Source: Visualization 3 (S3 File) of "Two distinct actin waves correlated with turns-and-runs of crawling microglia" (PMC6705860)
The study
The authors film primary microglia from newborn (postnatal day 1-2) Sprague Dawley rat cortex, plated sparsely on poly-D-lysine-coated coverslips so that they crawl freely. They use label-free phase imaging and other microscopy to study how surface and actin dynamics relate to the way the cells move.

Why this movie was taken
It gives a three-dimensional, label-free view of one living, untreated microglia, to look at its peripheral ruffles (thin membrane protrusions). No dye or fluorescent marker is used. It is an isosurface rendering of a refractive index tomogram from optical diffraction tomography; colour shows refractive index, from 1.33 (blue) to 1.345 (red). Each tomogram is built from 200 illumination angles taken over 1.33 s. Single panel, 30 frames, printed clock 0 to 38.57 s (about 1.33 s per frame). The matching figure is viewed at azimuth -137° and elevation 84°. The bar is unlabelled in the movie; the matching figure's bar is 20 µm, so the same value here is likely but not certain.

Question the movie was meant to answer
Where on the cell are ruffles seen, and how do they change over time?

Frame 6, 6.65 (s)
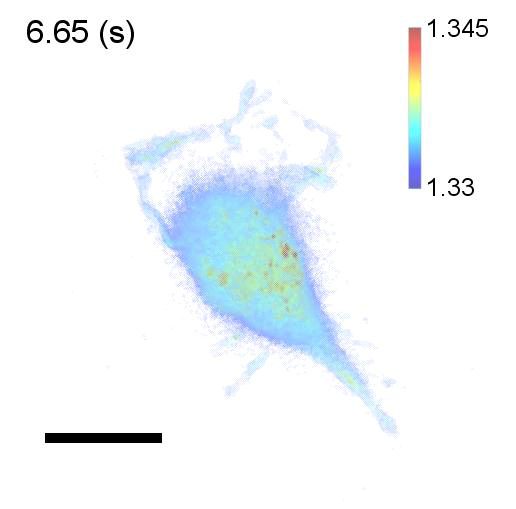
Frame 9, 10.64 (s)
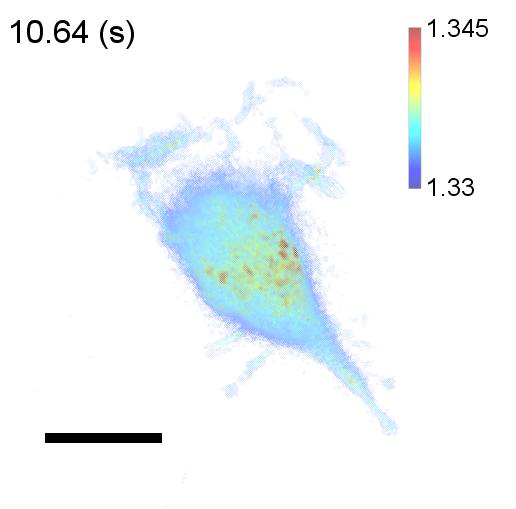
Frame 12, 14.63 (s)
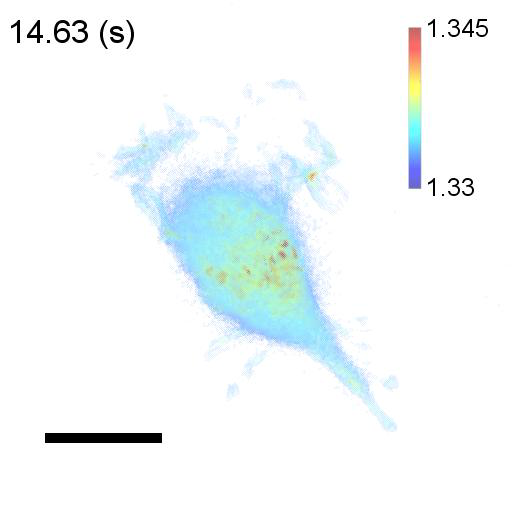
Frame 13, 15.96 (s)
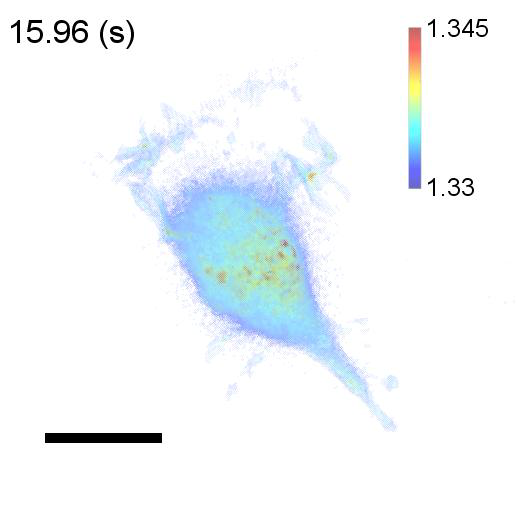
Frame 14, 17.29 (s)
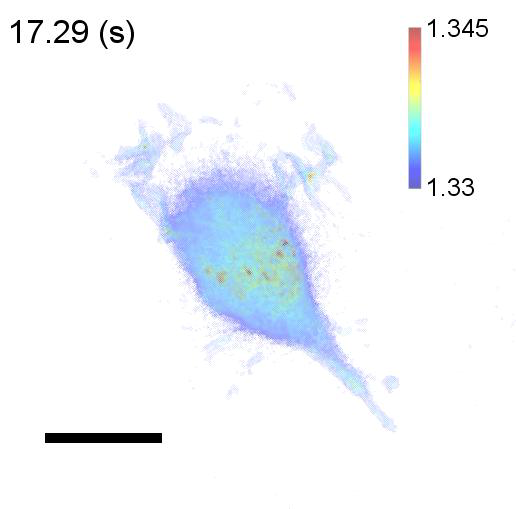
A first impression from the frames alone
A dense spot with an inward streak sits at a ruffle's foot, and its loss follows separation of the adjacent fold. Seen: the flank ribbon first narrows to a sharp strand ending at this stretch of body margin (frames 6-7). A faint streak pointing into the body shows there by about frames 10-12. It condenses into a small spot by frame 16 and is among the densest points in the cell from about frames 18 to 27. A straight slip joins the margin just behind it around frames 22-25. That slip bends into an arc and shows a gap at its base, and the spot almost vanishes by frame 28. The spot survived an equally low baseline in frame 24, so a global index drop does not explain the loss. Inference: a mechanical hinge or anchor (packed actin, a membrane pleat or an adhesion-linked bundle) may build where a sheet has folded and come apart when the neighbouring fold lets go. An organelle that arrives at the margin and leaves is the main rival.

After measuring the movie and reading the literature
Dense spot forms and fades beside microglial ruffle
In one crawling microglia, one micrometre-sized dense spot condensed over about 15 seconds where a ruffle meets the cell body and faded in place within about 4 seconds, just after a neighbouring membrane slip came away; since nine other such spots appeared out in the front ruffles, a mechanical anchor is not shown.

What caused the spot, what it is made of and how high it sits cannot be tested here: the movie is a colour rendering of one cell, with no markers and no raw volumes. What follows is one spot and one slip release.

The first reader saw something real. Where the left front ruffle runs into the cell body, a faint streak appears at frame 9 and points into the body. Over about 15 seconds it shortens, shifts about 1.4 um along the margin and condenses into a spot about 1 x 1.8 um. It holds a contrast near 89 in frames 18-27, then falls to 45, 34 and 12. Dimming of the whole tomogram does not explain this: frame 24 was as dim and the spot stayed at 76, while granules near the nucleus and two ruffle spots persist at frame 28.

The neighbouring slip is also real. It appears at frame 21, about 2 um behind the spot. Its root is near background by frame 27, one tomogram before the spot falls, and the local margin then retracts by about 0.85 um. So the proposed order holds in 1 of 1 event.

Several measurements go against a hinge. The spot was built long before the slip existed. Its inward streak, the part most like a cable, is lost by frames 26-27, at or before the gap. Of 11 tracked foci at or outside the body edge, only this one is at the body margin; nine lie in the front ruffles and one at the tail. Membrane losses are frequent, with five patches flagged at frame 27 alone, so a one-frame match is weak. The right ruffle focus is ambiguous: its decline overlaps some sheet losses but precedes the separation of its outer sheet.

The best reading is a short-lived pile-up at folding or meeting sheets, as a pleat or packed actin. That is an inference: the position of the other foci on folds was judged by eye, and the tail focus does not fit. An organelle remains possible; S5 shows a stable marginal granule for 39 minutes, unlike this brief spot, but depth is unreadable. S2 could not test the point, as its body margin is saturated.

Fig 2D shows the cell before the spot exists, and the text read does not mention such foci. Ruffle collision with base signalling in macrophages is the nearest known result opened. What is left as new is one label-free, seconds-scale example in microglia.

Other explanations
1. Hinge or adhesion-linked bundle failing on slip release (about 12%). For: the order gap, spot loss, margin retraction. Against: n = 1, streak lost first, 10 of 11 foci elsewhere, five opacity losses flagged in the same frame. A typical podosome is unlikely: reported lifetimes are minutes.

2. Organelle or vesicle arriving and leaving (about 15%). For: S5 shows a dense granule just inside the margin for 39 min; depth is not readable here; the tail focus shows dense spots occur away from folds. Against: that granule is stable and travels with its cell, whereas this contrast ramps from a streak at a nearly fixed site and fades with no track leaving.

3. Ruffle closing on itself or a nascent macropinosome (about 10%). For: ruffle collisions and curling are common in macrophages and signalling peaks at the ruffle base. Against: a fluid vesicle should be low in index, and no ring is seen.

4. Rendering or reconstruction effect (about 8%). For: 1.33 s scan, Rytov and non-negativity; overlapping transparent layers darken colour, so sheet overlap alone could raise the signal; the largest drop falls on a dim tomogram (f28). Against: smooth course over 20 tomograms, stable granules, and still low at f29 when body level is normal.

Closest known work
Nearest opened: PMC8355319 (passages): lattice light-sheet of macrophage ruffles that curl, collide and seal; PI3K signal peaks at the ruffle base after closure. Same: converging ruffles and a base focus. Differs: lipid-signal probe, macropinosome outcome. Left as new: one label-free dense spot at a microglial ruffle foot, timed in seconds against a slip coming away.

PMC6705860 (source, opened): ruffles fold and collapse every ~6 s; no focus reported in what was read.

PMC11507850 (review, passages): F-actin tent poles cross and twist, then the veil collapses. Same: actin convergence. Differs: LPS-stimulated, dorsal.

PMC7296148 (passages): actin bundles drift, fuse and interact with actin folds in disk-shaped fibroblasts. Differs: no transient spot lost with a sheet.

PMC3423073 (passages): rat microglial podosomes under 1 um, lifetimes of minutes. Same cell type and size. Differs: ventral, numerous, longer lived.

PMC12752515 (not opened, search abstract only): Rap2 at retracting lamellipodia ruffles.

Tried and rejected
Hue-to-index conversion against the colour bar: rejected, since overlapping layers darken red off the bar and known red spots were missed; the blue-deficit measure recovers them. Peak list in a check was swamped by scale and colour bars; redone masked. Global dimming at f28: rejected. Repeated frames: none. Drift: spot fixed within about 2 px, f19-29. Slip as cause of formation: rejected, the spot is strong before the slip appears. S2 as a test of margin spots: not valid, margin saturated. Timing coincidence: census of opacity losses shows such losses are common, so the match is weak. Literature searches matched titles and abstracts only, so absence there is weak evidence.

